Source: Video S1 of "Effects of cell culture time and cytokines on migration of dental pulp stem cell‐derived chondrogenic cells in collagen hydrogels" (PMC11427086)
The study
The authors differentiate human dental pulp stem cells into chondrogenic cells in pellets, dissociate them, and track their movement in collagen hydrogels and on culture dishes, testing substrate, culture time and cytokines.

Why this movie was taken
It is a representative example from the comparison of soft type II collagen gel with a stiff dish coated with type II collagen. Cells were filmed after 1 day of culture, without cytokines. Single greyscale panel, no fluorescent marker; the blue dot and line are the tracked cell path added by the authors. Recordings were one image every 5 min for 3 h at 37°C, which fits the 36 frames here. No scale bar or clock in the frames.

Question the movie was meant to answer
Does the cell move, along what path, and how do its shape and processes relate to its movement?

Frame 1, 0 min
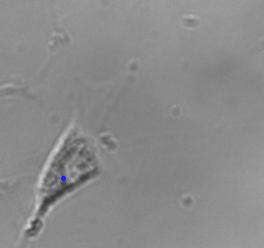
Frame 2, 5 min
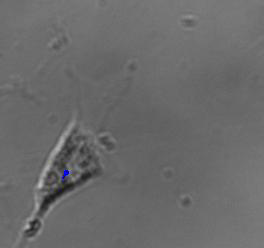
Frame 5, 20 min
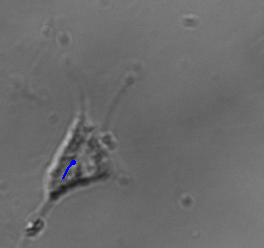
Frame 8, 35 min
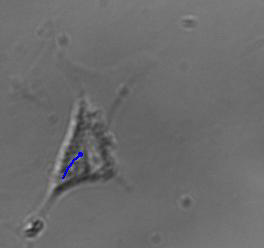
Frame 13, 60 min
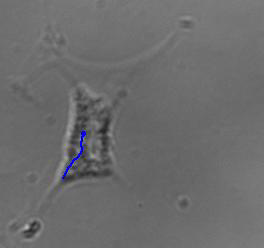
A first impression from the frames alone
Most of the tracked migration is the body moving into a lamella that had already spread, not advance of the leading edge. Seen: a faint concave lamella edge already lies well ahead of the body in the first frames. Over the movie its middle creeps forward by roughly a quarter of the tracked point's net path. One front corner reaches the particle at 60 min and is at the same place at 175 min, while the tracked point moves a long way in between. The clear lamella narrows until granular cytoplasm almost fills it, and the body changes from a long wedge to a short, wide triangle. Inference: the path mainly reports contraction and redistribution of cytoplasm toward a held front. Body-centre tracking over 3 h could then overstate true translocation of the cell footprint, and a new lamella would be needed for movement to continue. The notes describe catch-up in single intervals but not this balance over the whole film.

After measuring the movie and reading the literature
Cell body catches up with a slower front
In one filmed crawling cell the tracked point travelled about three times as far as the middle of its front edge, but that front was still being extended and rebuilt, so the cell really did relocate rather than just filling a sheet it had already spread.

A chondrogenic cell made from dental pulp stem cells crawls on a collagen-coated dish. Does its recorded path show relocation, or mostly the body moving up inside an area already covered? Membrane labels, adhesion markers, longer films and more cells would be needed to settle the mechanism; none is available, so what follows is one unlabelled cell.

The imbalance is real in this cell. The middle of the concave front rises about 38 px (23 um), while the tracked point rises 115 px and travels 129 px net. Debris drifts no more than about 3 px. The clear zone narrows at mid-front and the body shortens and widens.

Two parts of the claim fail. The front was not already spread: its right corner extends about 40 um in the first hour, and only 18% of the final body lies in the initial outline, against 68% in the 60-minute outline. Nor was the corner held: it touches a particle at 60 min, withdraws by 80-85 min, regrows by about 95-105 min, and later passes it. The arc pauses between 35 and 90 min, which favours the first reader, then advances again. Net loss of lamella area is not established.

By hand tracing, the footprint centroid moves about 70% of the dot's distance and the granular body 84%. Just over half of the shortfall is dot placement: it starts 19 px behind the body centroid and ends 3 px from it. The rest is body moving within the footprint. A nucleus-like oval moves as far as the dot overall (109 versus 111 px), though less in between. The path is a fair net record of soma movement and a modest overstatement of footprint movement. Contraction as the cause is untested.

Of three other films, one gel cell looks similar by eye, moving up pre-extended processes, but its tips could not be measured. The other dish cell goes against it: front and dot advance equally in the first leg. The last gel cell barely travels.

The paper says processes guide migration and shows this cell in Fig 3a as a dish cell, without comparing front and body. Fig 3i appears to outline its granular body only, so 'cell area' leaves out the lamella.

This is the known cycle of protrusion, rear release and body translocation (PMC7463699). Extensions, nucleus and centroid were tracked separately and more rigorously in PMC3972233. Known biology, with a minor measurement caveat from one cell.

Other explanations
1. Strong version, contraction into a fixed pre-spread lamella, about 8%. For: the arc's middle almost pauses between 35 and 90 min. Against: corner growth in 0-60 min, withdrawal and regrowth, renewed arc advance, 18% overlap.

2. The visible arc is not the true edge and a thin lamellipodium leads it, about 5%. For: no membrane label; transmitted light can miss thin sheets. Against: the arc ends in visible corner tips and is continuous in kymographs. Cannot be excluded from these images.

3. Measurement artefact (drift, dot placement, tracing), about 2% as the whole explanation. Drift is no more than about 3 px and dot placement accounts for about 21 px, against a 77 px gap between arc and dot rise. Frame 1 has different brightness and a faint arc, but frames 2-8 also show the arc well ahead (column SD about 1-4 px).

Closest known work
Nearest: PMC3972233 (opened, keyword passages). It tracked cell extensions, nucleus and geometric centroid separately in glioma cells on line patterns (n=15) and found nucleus and centroid decoupled in C6, correlated in U87. Same measurement idea, more rigorous; differs in cell type, confinement and oscillation.

PMC7463699 (opened, passages): states mesenchymal migration as repeated front protrusion, rear retraction and cell body forward translocation. Same cycle; studies spreading fibroblasts.

PMC5863766 (opened, passages): separates front and rear margin displacement in Dictyostelium. Same principle; different cell and question.

PMC10881163 (opened, passages): abstract says fibroblasts migrate discontinuously with transient protrusions and irregular abrupt tail retractions. Same behaviour; different focus.

PMC11427086 (source, opened): same cell and process-led migration; no front/body balance.

Left as new: only the numbers for this one cell of this cell type.

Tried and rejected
The first dot tracker jumped onto the trail in S2, S3 and S4; a continuity tracker replaced it for net values, though its S2 and S4 path lengths are still inflated (S2 287 px, S4 219 px) and are not used. S3 tip kymographs are dominated by gel texture and give no tip speed. Texture segmentation of the body merged the bead, processes and trail, so hand polygons with 4 px jitter were used; jitter does not test misjudging where the faint lamella ends. A kymograph along the net path missed the arc early on; vertical columns worked. DP columns x=88, 120 and 124 locked onto other edges and were not used for the stated range. Searching for these cells found only the source paper.

